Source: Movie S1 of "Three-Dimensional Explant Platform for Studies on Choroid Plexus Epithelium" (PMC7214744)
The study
The authors grow fragments of adult C57BL/6J mouse choroid plexus in Matrigel as three-dimensional explants (organoids) with luminal spaces, and test whether they can be used to study choroid plexus epithelium and its interactions with immune cells.

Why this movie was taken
It is an example of live monitoring of immune cells with explants. Two closely positioned mouse explants are embedded in Matrigel with neutrophils purified from mouse blood. In these experiments the cytokines IL-6, IL-1 and TNF-alpha were added. Single panel, transmitted light only: no fluorescence is shown, and the orange tint is not described as a marker. The explants are the large structures near the centre; the small separate cells around them are presumably the neutrophils. The time-lapse covers 2 h in 51 frames, so about 2.4 min per frame if evenly spaced (the methods give 2 min for the confocal recordings). No clock or scale bar is printed.

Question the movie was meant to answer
How do neutrophils behave around the explants over time, and what contact, if any, do they have with them?

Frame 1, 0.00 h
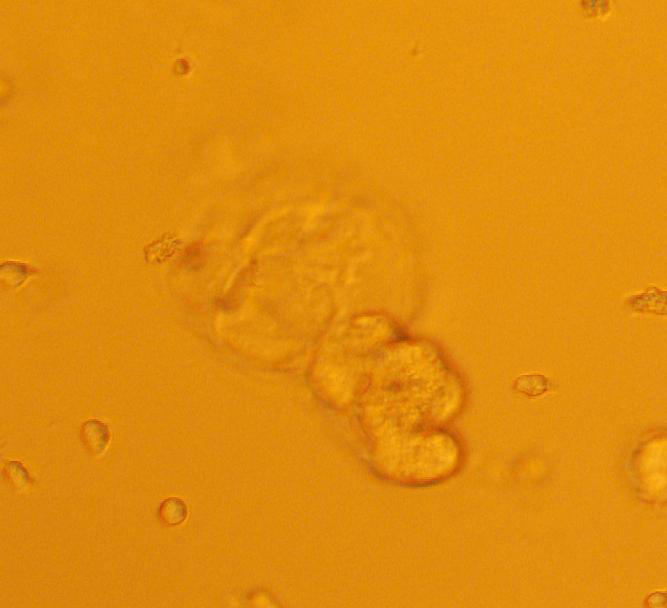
The choroid plexus epithelium normally forms the blood-CSF barrier: a single layer of cells, sealed by tight junctions, that secretes cerebrospinal fluid and controls what passes from the leaky stromal capillaries into the ventricle. Immune cells use it as an entry route to the brain, and in inflamed animals neutrophils gather there. Here, fragments of that epithelium have closed into explants in Matrigel without blood flow, so any neutrophil that reaches them must crawl through the gel. IL-6, IL-1 and TNF-alpha mimic inflammation; they can prime neutrophils and probably induce epithelial chemokines and adhesion molecules. The movie tests whether neutrophils move, find the explants and stay.

At the start, the two explants already touch or overlap. One is large, rounded and faint, consistent with a thin wall around a lumen, although it lies partly out of focus; the other is compact, lobed and granular, with smooth, intact borders. The presumed neutrophils are sparse and in mixed states: some are round and probably resting, while others are elongated or irregular with ruffled edges, suggesting polarised, activated cells. Most stand clear of the tissue. One irregular cell lies beside the large explant's edge, but a single focal plane cannot show whether they touch.

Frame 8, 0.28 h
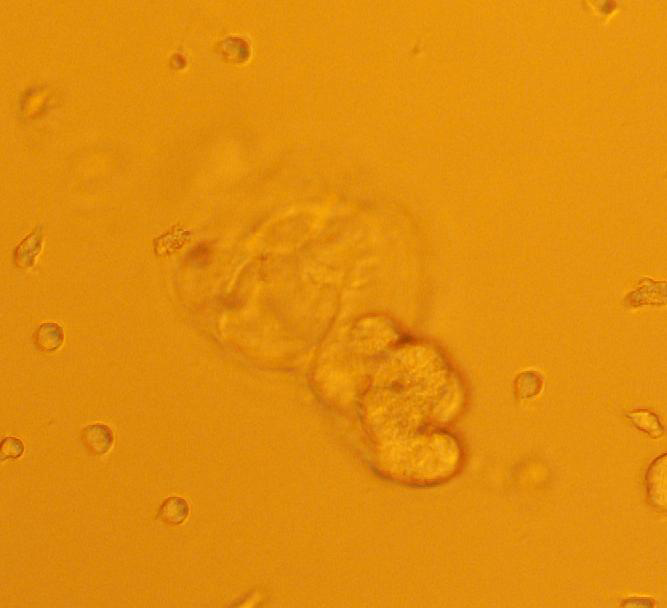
Some neutrophils are now repeatedly remodelling their cortex, while others barely respond. The cell beside the compact explant changes from elongated to pear-shaped to branched, then becomes nearly round, yet ends almost where it began. This suggests that it extends and withdraws actin-driven protrusions without holding one stable front, probing the gel rather than following a strong gradient. Other motile cells enter and leave the focal plane on the side facing the large explant; one trails a thin process, probably a tail pulled in by myosin contraction. Several round cells stay put, so cytokine exposure is not activating all cells equally.

No cell clearly reaches either explant, and the epithelium stays intact. The irregular cell beside the large explant keeps its crinkled outline but shifts by nearly half a round neutrophil's diameter, about twice as far as the blurred tissue spot next to it. A cell that moves without changing shape is more likely carried along than crawling. My reading of ruffled edges as activation is therefore doubtful here: it may be dying or stuck to a part of the explant that is itself shifting.

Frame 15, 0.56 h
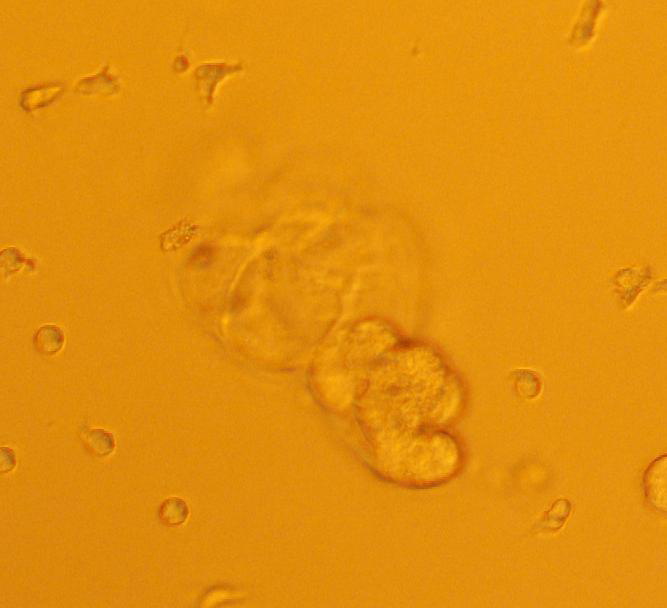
Part of the neutrophil population is migrating fast and in changing directions, while the rest stays anchored. Motile cells shift by about a body length or more between frames, which fits amoeboid crawling: actin pushes the front forward and myosin pulls in the rear, with little need for firm adhesion. Near the large explant, one cell comes into focus and another draws out to meet it; they overlap end to end, then separate but stay close. This is probably a chance encounter, though neutrophils elsewhere recruit one another with leukotriene B4 (PMC7372224).

The nearly round cell next to the small dark body becomes three-pronged without travelling far, and another round cell now bulges on one side. Rounding is therefore not always a stable resting state, as I first implied.

Another motile cell arrives beyond the compact explant but slows short of it. I see no consistent approach to either explant, and both borders stay intact. The tissue is not motionless, though: the large explant's folds have shifted by about a third of a neutrophil diameter since the start. The crinkled cell has moved more than twice as far with its outline unchanged, which fits a dead or stuck cell carried by the turning tissue better than an active crawler.

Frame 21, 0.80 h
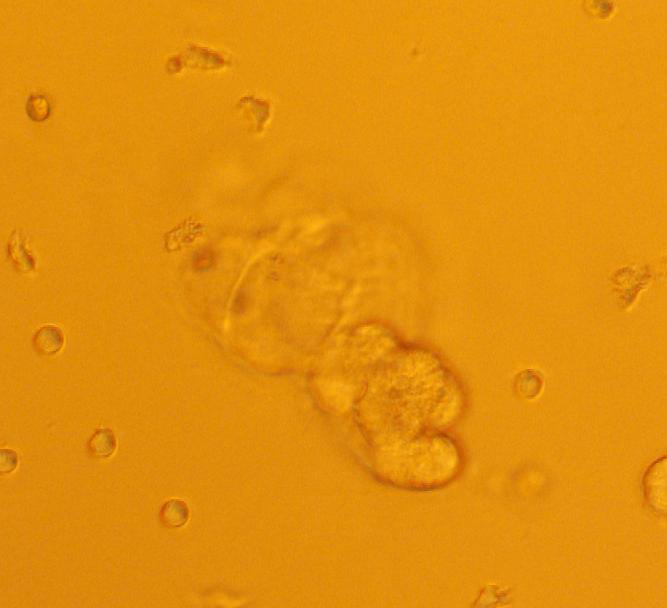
A neutrophil comes close to the large explant, then turns away, so nearness alone does not make it stop. It is one of the pair that met earlier: it leaves its partner, crawls toward the explant's hazy outer region at roughly a body length or more per frame, then curves along that side and heads back out. It alternates between compact, forked and bent shapes, as expected if new actin fronts keep replacing old ones. This fits a wandering search better than a strong, sustained attractant gradient, although a weak or brief cue remains possible. One focal plane cannot rule out a fleeting touch.

Shape change and travel are clearly separable. The former partner and the cell beside the small dark body keep remodelling but gain little ground; the latter reaches out far enough to meet that body end to end at 0.60 and again at 0.80 h. A round cell near the compact explant repeatedly puts out and withdraws small bulges, probably blebs or short protrusions. The cell that had slowed beyond that explant moves away, rounds up and disappears from view. The crinkled cell has crept only about a fifth of a neutrophil diameter further, and neither epithelial border opens.

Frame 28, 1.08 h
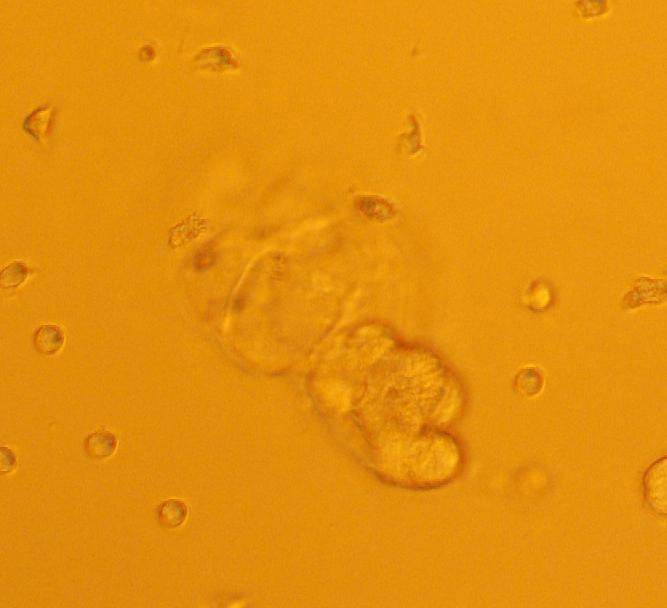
A neutrophil now makes the most direct approach so far to the large explant, and by the end it overlaps the explant's outer edge. This dark cell enters the view at 0.92 h from well outside the tissue and covers about two cell diameters per frame, tapering to a thin rear process, likely a uropod retracted by myosin. The earlier visitor, which had turned away from the explant, crosses near its path, travels further off until 1.00 h, then turns back toward the same side. This weakens my reading of pure wandering: a local chemoattractant from the explant, or leukotriene B4 relay between the cells, is possible, but two short tracks could also arise by chance. The dark cell is sharp while the wall is blurred, so it may lie at a different depth without touching.

Elsewhere, the neighbour of the small dark body keeps reshaping, and after their contact the body is displaced about one neutrophil diameter away from it, as if pushed directly or through the gel. A round cell far from the explants becomes spindle-shaped, rounds and turns angular with little travel. Another enters focus beyond the compact explant, then stalls while reshaping. Neither epithelial border visibly opens.

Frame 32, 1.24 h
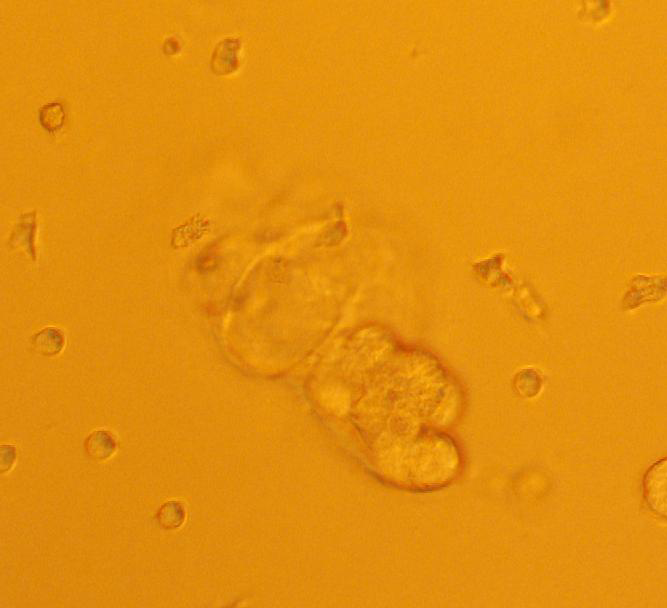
The neutrophil that overlapped the large explant's edge does not stay, while the second one moves in, so reaching the epithelium still does not reliably arrest a cell. By 1.12 h the first cell is crawling along the hazy outer region, and it then heads away, switching between spindle, crescent and forked shapes. By 1.24 h it lies end to end with the reshaping neutrophil beyond the compact explant. This weakens my idea of a strong attractant from the explant; leukotriene B4 signalling between the cells could explain the meeting, but so could chance.

The second cell stretches toward the large explant, pauses and bends around 1.16-1.20 h, then advances more than a body length and overlaps the end of a bright fold, its thin rear process pointing outward. This is the best candidate contact so far, but it is seen in a single frame and one focal plane. Neither overlap shows neutrophil entry.

Elsewhere, the triangular cell rounds up, most round cells stay put, and the epithelial borders remain intact.

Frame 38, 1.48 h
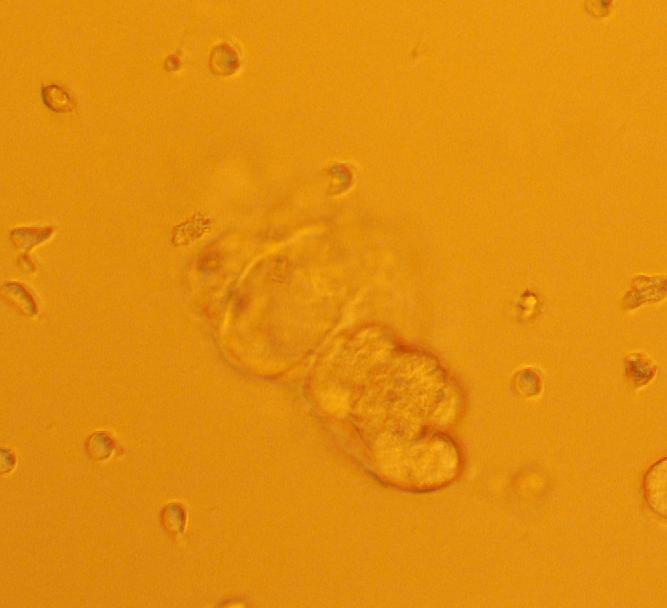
The neutrophil at the large explant crosses the fold and lingers, but the epithelium does not hold it. Through 1.36 h it overlaps the explant's interior and becomes compact, making this the longest candidate contact so far. It then stretches outward, leaves the fold and curls into a crescent just beyond it. Brief adhesion to the epithelium is possible, but so is crawling above or below it. Entry into the lumen is not shown.

Beyond the compact explant, the paired neutrophils bunch together, then part. The darker one travels more than a body length per frame before slowing, while the other keeps reshaping almost in place, so their meeting leads to no lasting cluster.

Two long-round neutrophils now polarise late: one becomes bean-shaped by 1.36 h and starts crawling, and another draws out a tail from 1.44 h. These cells, which I took as unresponsive, were probably only slower to activate. A third puts out a small protrusion, but it has made such brief bulges on and off since the start, so this is continued probing. The one nearest the compact explant stays round. The epithelial borders remain intact.

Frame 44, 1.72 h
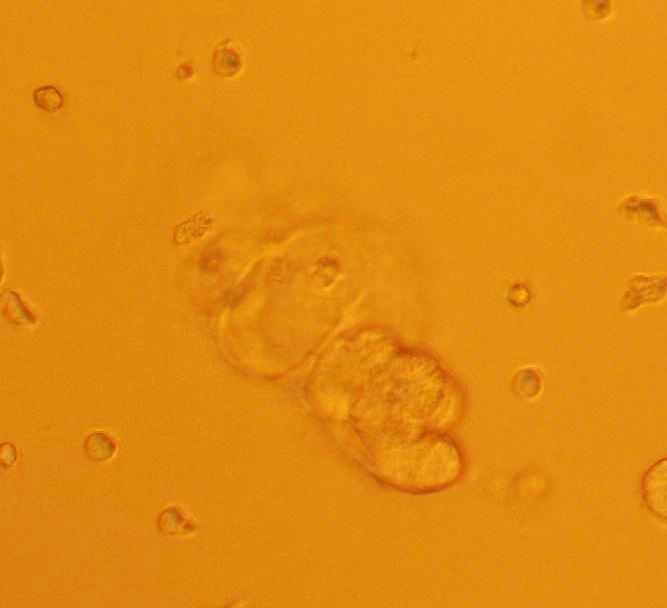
The neutrophil that left the large explant turns back, so departure does not end its interest in the tissue. From its crescent just outside, it crawls along the edge, turns inward by 1.56 h and overlaps the fold, stretched out, by 1.60 h. It then continues across the explant's projected interior, turns and becomes compact and curved by 1.72 h. Repeated visits by one cell suggest a short-range chemokine or weak adhesion to the epithelial surface, though confined wandering could do the same. It passes the fold without visibly disturbing the wall, so crawling above or below the epithelium remains as likely as transmigration.

Activation is reversible elsewhere. One cell withdraws its small protrusion and is round again. The late-polarised cell that had drawn out a tail keeps making new fronts but barely travels, and a crawler on the large explant's side rounds for two frames before elongating again. The round cell nearest the compact explant stays quiescent, and both explants stay intact.

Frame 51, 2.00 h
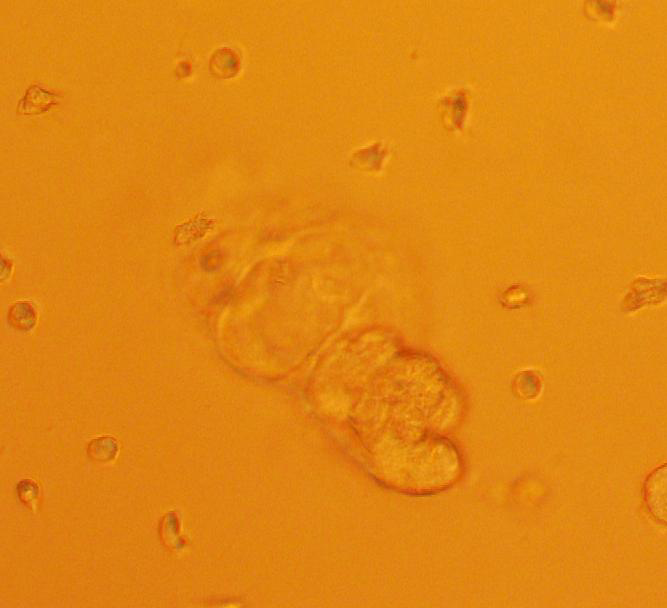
The neutrophil that kept revisiting the large explant leaves again, so the epithelium still does not hold it. From its compact form over the explant's interior, it straddles the fold at 1.76 h, reaches the outer region by 1.80 h, crawls along that side stretched and curved, and is clear of the tissue by 2.00 h. Crossing the outline so quickly, with no visible gap or squeezing, favours crawling above or below the epithelium over passage through tight junctions, though one focal plane cannot settle it.

Another neutrophil travels in from beyond the explants, pauses while reshaping at 1.80-1.84 h, and passes the large explant without turning toward it. It is as dark as the first visitor, last seen on that side at 1.64 h, and may be the same cell. The two cells end nearer each other, perhaps by leukotriene B4 signalling, perhaps by chance.

Elsewhere, several cells alternate between round and pronged shapes with little travel, one resuming brief protrusions from 1.92 h; the one nearest the compact explant stays round. Over 2 h, cytokine-exposed neutrophils make repeated, transient candidate contacts, most of them by a single cell, without visible accumulation, confirmed entry or epithelial damage.

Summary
Choroid plexus epithelium normally forms the sealed blood-CSF barrier. Here it forms two closely placed explants, and the presumed neutrophils must crawl through Matrigel to reach them. With IL-6, IL-1 and TNF-alpha present, these cells behaved unequally. Some were round for much of the movie, though none of the four followed closely was featureless throughout; others changed shape almost in place. A minority crawled about one to two cell diameters per frame and often turned, as in amoeboid migration, probably driven by actin at the front and myosin at the rear. One of a pair that met at 0.48 h passed the large explant's hazy outer region around 0.72 h and turned away. A second, darker cell entered at 0.92 h, overlapped that explant's edge at 1.08-1.12 h and left. The earlier visitor then came back: it lay over the bright fold and interior from 1.24 to about 1.40 h, left, returned at 1.60-1.76 h, and was clear by 2.00 h. Pairs of neutrophils met and parted without forming a cluster. The explants moved slowly: the large one's visible folds turned by about 10 degrees, and the compact one shifted by about 0.4 of a cell diameter. No break in their borders was visible.

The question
The movie answers this partly. It clearly shows mixed motility, changes of direction and repeated visits to the large explant. The visits come from just two clearly followed cells, and one of them made the near pass and both longer visits, so this is not a population response. I saw no convincing visit by a crawling cell to the compact explant, and no accumulation at either. Whether the visits were physical contacts remains unresolved: the dark cell was sharp over a blurred rim and may lie above or below it. The fold is closer to focus, so the overlaps there, about 10 min each, are the better candidates. Adhesion, transmigration and luminal entry are not demonstrated. Few cells, unlabelled identities and no cytokine-free comparison in this movie prevent conclusions about attraction or what the cytokines did.

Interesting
1. Quiescence and activity interconvert in both directions. The cell nearest the compact explant is branched until about 0.24 h, makes brief protrusions until about 0.76 h, then is essentially round to the end; another is essentially round until 1.40 h and polarised for most of the time after that. This could reflect different priming or local adhesion. I am confident of the shape changes, not the cause. Test: track calcium and F-actin with and without cytokines.

2. The crinkled cell beside the large explant moves about 1.5 cell diameters, mostly in the first hour and about twice as far as the blurred tissue spot beside it, yet its outline stays the same. It is probably a dead or trapped cell carried by a turning explant; an attached resident macrophage is less likely without any remodelling. The tissue movement could be epithelial contractility, fluid movement or gel creep, since an embedded out-of-focus cell also drifted. Low confidence in identity and cause. Test: Ly6G, Iba1 and viability labels, z-stacks and embedded beads.

3. The small dark body, about half a neutrophil's diameter, meets the protrusions of a neighbouring neutrophil at 0.60 and 0.80 h, then shifts more than a cell diameter away by 1.08 h and returns near its start by 1.52 h. Moving away argues against a simple pull by a tether; a push followed by elastic recoil of the gel fits better. It could be a leftover red cell or debris. Moderate confidence in displacement, low in mechanism. Test: embedded beads, membrane labels, and myosin inhibition.

